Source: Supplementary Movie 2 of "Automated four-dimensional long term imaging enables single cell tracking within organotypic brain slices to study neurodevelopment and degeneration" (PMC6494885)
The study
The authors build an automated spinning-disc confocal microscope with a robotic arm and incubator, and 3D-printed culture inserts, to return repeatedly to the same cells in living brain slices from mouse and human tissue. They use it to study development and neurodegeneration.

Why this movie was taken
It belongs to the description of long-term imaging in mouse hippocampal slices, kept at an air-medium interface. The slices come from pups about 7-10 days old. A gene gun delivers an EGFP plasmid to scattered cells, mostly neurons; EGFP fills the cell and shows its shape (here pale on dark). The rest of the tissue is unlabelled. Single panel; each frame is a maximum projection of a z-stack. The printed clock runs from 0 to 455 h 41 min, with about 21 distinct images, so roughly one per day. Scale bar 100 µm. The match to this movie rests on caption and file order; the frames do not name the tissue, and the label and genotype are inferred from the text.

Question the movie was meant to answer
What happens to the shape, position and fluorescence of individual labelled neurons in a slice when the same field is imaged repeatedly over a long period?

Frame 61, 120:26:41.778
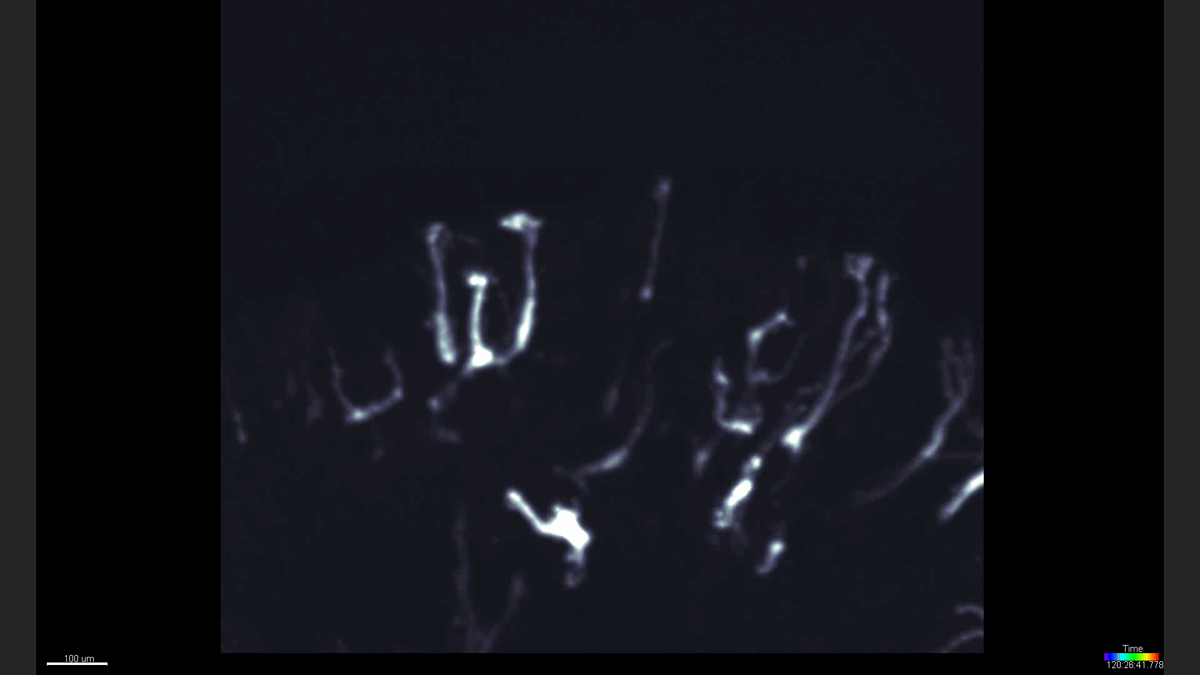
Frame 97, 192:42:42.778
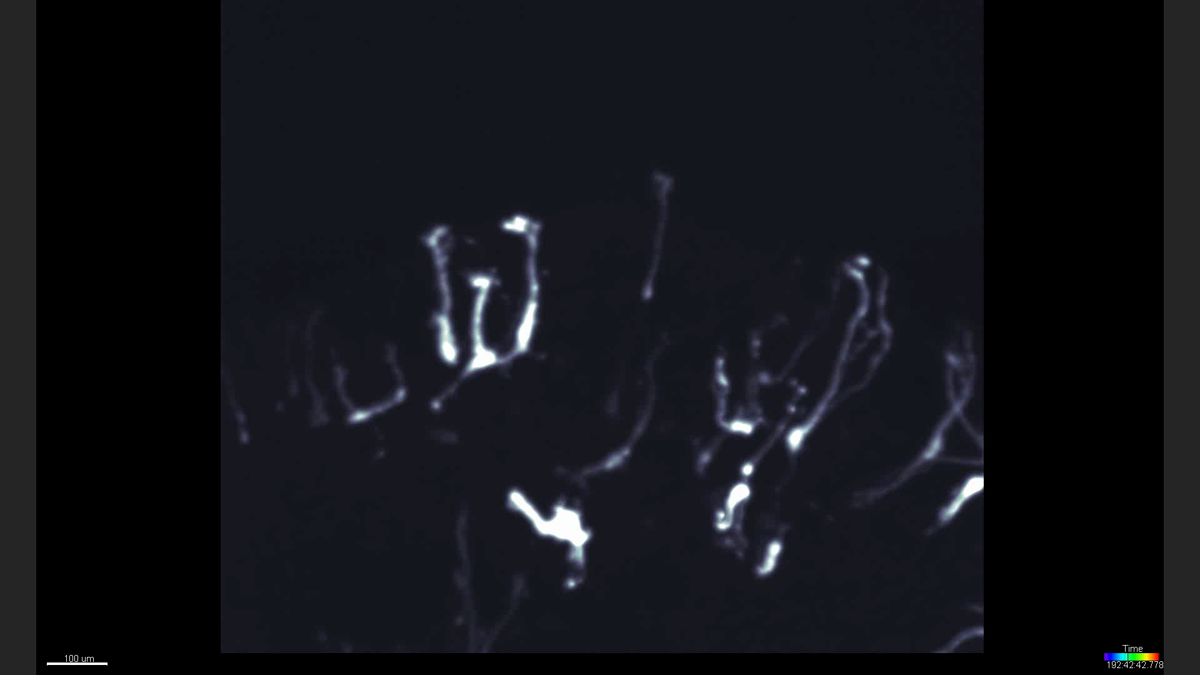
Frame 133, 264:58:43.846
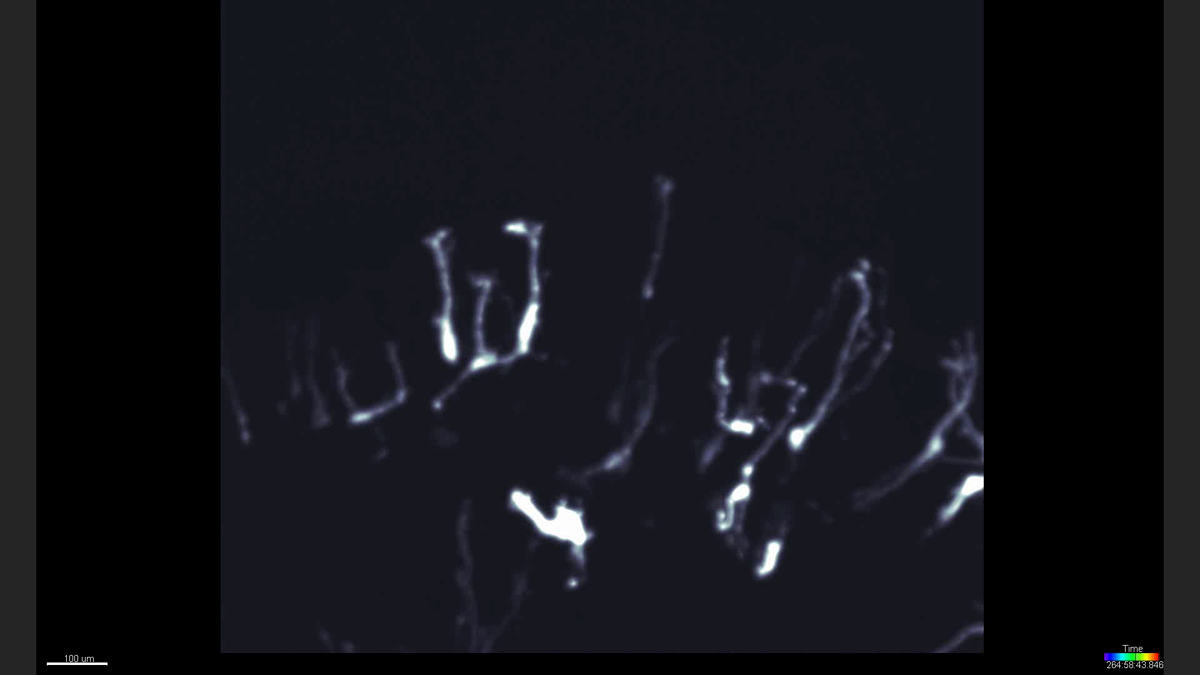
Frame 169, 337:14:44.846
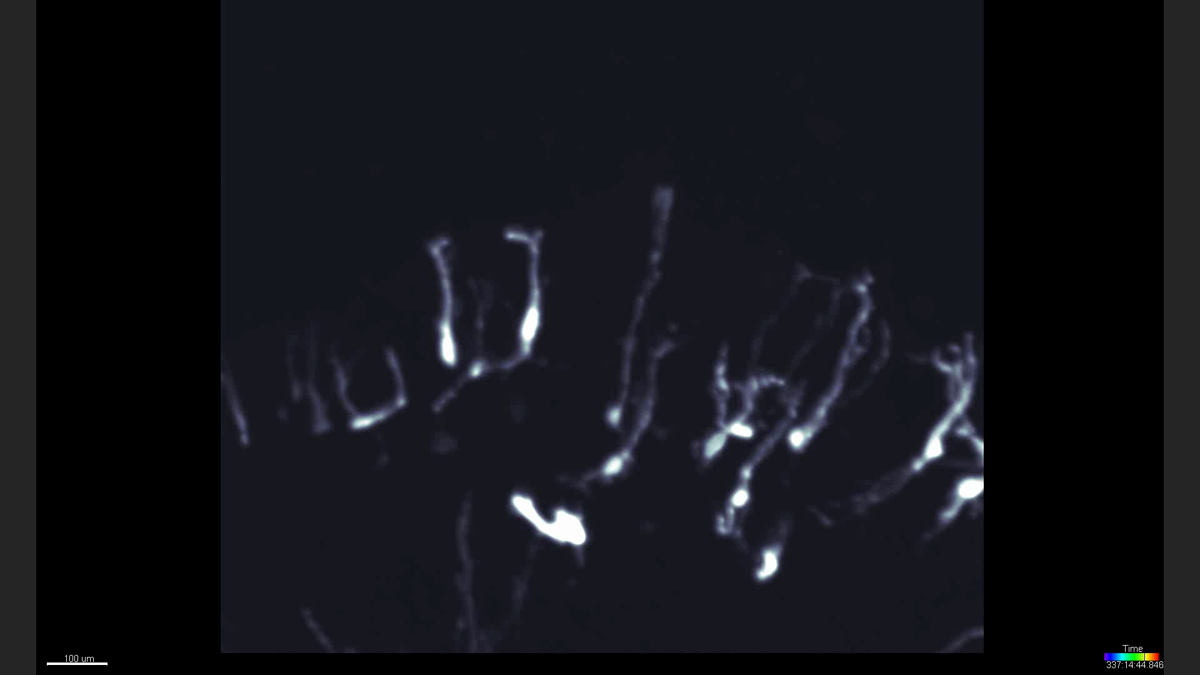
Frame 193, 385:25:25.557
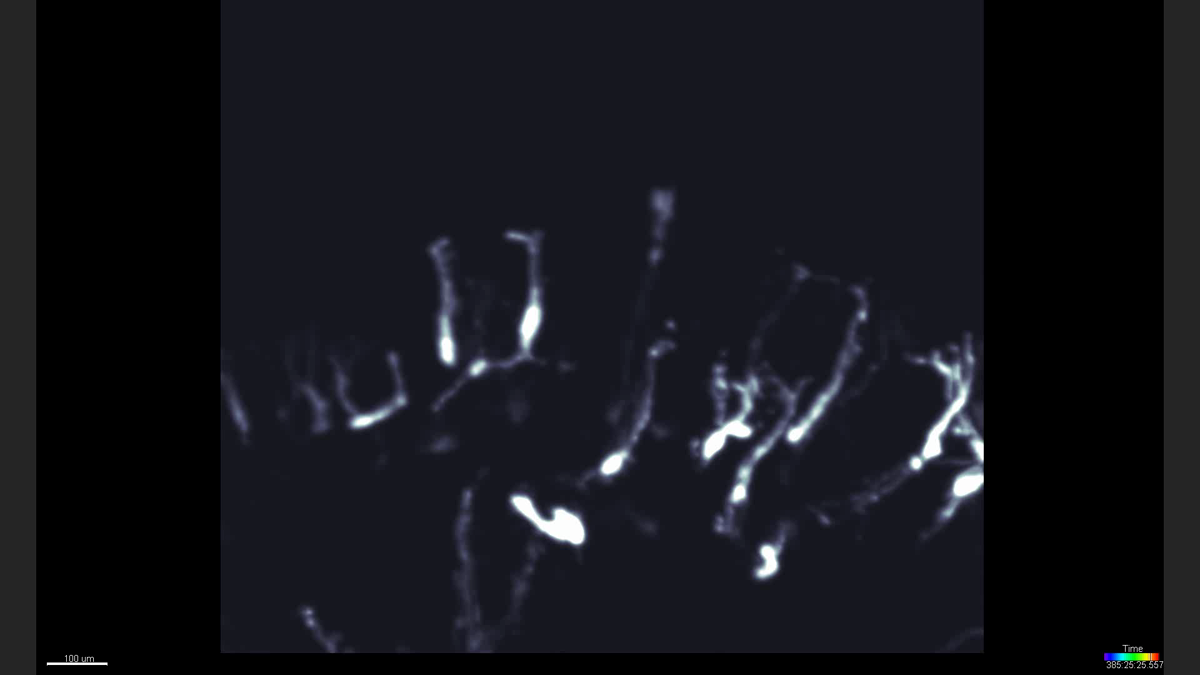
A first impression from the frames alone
EGFP reverses polarity: the upper dendrite refills while the lower hooked process empties, after a bead held its place for about nine days. Seen: after the upper dendrite empties, a bead just above the body stays at nearly the same place from about 96 to 313 h, while the lower hooked process stays clearly visible. Between 361 and 433 h the upper dendrite becomes thick and smooth, the separate bead merges into it, and the lower process dims. Known: dendritic beading usually either reverses fairly quickly or goes on to fragmentation, so a stable bead followed by refilling would be unusual. Inference: a long-lived constriction may have opened and let cytoplasm back in, or the cell may have rebuilt its upper dendrite at the expense of the lower one. A second cell crossing here is the main alternative.

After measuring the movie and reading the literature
A dimmed nerve branch brightens again after days
In one nerve cell in a mouse brain slice imaged daily for 19 days, an upper branch dimmed to about a tenth of its starting brightness, stayed dim for over a week beside a bead that hardly moved, and then brightened again while a lower process faded; why this happened is not known.

Whether this is one continuous cell could not be tested: there are no z-stacks, nuclear label or bleaching data, and bright pixels are clipped. The observation itself holds, in 1 cell of 1 movie.

Seen. Over 20 daily images the upper dendrite region falls from 141 to 15 thousand grey units by 169 h, stays near 20 until 313 h and reaches 99 by 456 h. The lower hook peaks at 217 h and loses 73% by the end. A bead stays within a few pixels from 145 to 361 h, about nine days, and joins the body by 410 h. Drift is small. The field brightens 36% up to 385 h, then dims 40% while the dendrite still rises.

What narrows the first reading. The region that drained held the cell's brightest mass at time zero, so this was not simply a thin dendrite losing label; the signal centroid moved about 64 um down the axis and about 46 um back. Signal beyond the bead never vanished and rose from 193 h, before the bead joined. The hook faded days before the dendrite rose much, so its contents did not simply transfer. Polarity was not tested, having no marker.

What counts against my own reading. The lower body peak stays in place to the end, so a returning cell body is not seen. The upper segment brightens with its own peak, and a notch between it and the bead persists to 434 h, as a second cell or separate segment would show. Total signal is not conserved. Large local changes are common: 20 of 125 tiles rose more than threefold.

One neighbour moved its brightest mass about 75 um up its own dendrite during the same days. The match is r=0.99, but over seven monotone points and one pair; a left-hand neuron did not shift that way. A shared cause is a lead only.

I favour redistribution of cytoplasm along one axis with process remodelling (about 50%, inferred), then a second cell or segment (20%) and a reopened constriction (15%). In Movie 3 the full sequence occurs in 0 of 3 neurons; one moves its body into its dendrite.

The paper reports blebs, late clumping and rare soma movement (7 of 622), not this cell. PMC5335612 is the nearest: soma shift with opposite fates of two processes. What is left as new is a bead in place for nine days followed by re-brightening of the same track.

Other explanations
1. A second labelled cell, or a separate segment, lying in the same track: about 20%. For: crowded field, other bright bodies appear late (e.g. 716,447 from 337 h), and the upper segment brightens as its own peak with a notch below it. Against: it follows the existing ridge and no body is seen travelling in.
2. Long-lived constriction that opened (reader's idea): about 15%. For: stable bead, then smooth dendrite. Against: slow rise beyond the bead from 193 h while bead is separate; B brightens without a bead. Blur prevents exclusion.
3. Upper dendrite rebuilt at the expense of the hook: about 8%. For: late r=-0.98 (seven monotone points). Against: hook drops from 66.7 to 47.8 by 313 h while the dendrite gains only 18.6 to 22.5. Axon or dendrite identity, hence 'polarity', is untested.
4. Optical change (gain, depth, flattening, hook leaving the volume): about 7%. For: the supplement describes slice flattening, the field rises 36% by 385 h, depth is unmeasurable. Against: later field fall, and hook gradient/mean stays 0.152-0.184 from 120 h.

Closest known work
Nearest: PMC5335612 (opened): granule cells in hippocampal slices followed for weeks; in one, the soma shifts along its primary dendrite and one primary dendrite withdraws while the other grows. Same: opposite fates of two processes, soma shift. Differs: newborn cells, no bead, no re-brightening of a dimmed dendrite.
PMC8414139 (opened): differentiated granule cells move their soma into a dendritic branch within 8 h of kainate or Reelin block. Differs: treated, about 8-10 um on average; untreated cells did not move.
PMC4963407 (opened): same mechanism.
PMC12502544 (opened): beading in young mouse slices lasting up to 70 min and blocking calcium spread. Differs: minutes, many beads.
PMC6494885 (source, opened): blebs, clumping, rare soma movement.
PMC11790675 (opened): spine changes, not this. PMC3115751 (Murphy & Danzer 2011) could not be opened.
Left as new: one bead in place for about 9 days followed by re-brightening of the same track, in one cell; not found in 10 searches.

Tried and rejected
Global gain as sole cause: rejected, field falls 40% from 385 to 456 h while the dendrite rises; it may contribute before 385 h. Drift <=1.7 px per step. Repeated frames only within a day. Simple defocus of the hook: not supported. One-for-one transfer from hook to dendrite: timing fails. Sealed plug: not supported, not excluded. Claim that neighbours shift together: narrowed to one pair, because a left-hand neuron did not and both curves are monotone. Claim that A's body returned: dropped, its lower peak stays put. Movie 3 late intensities are inflated by general brightening and used only qualitatively.

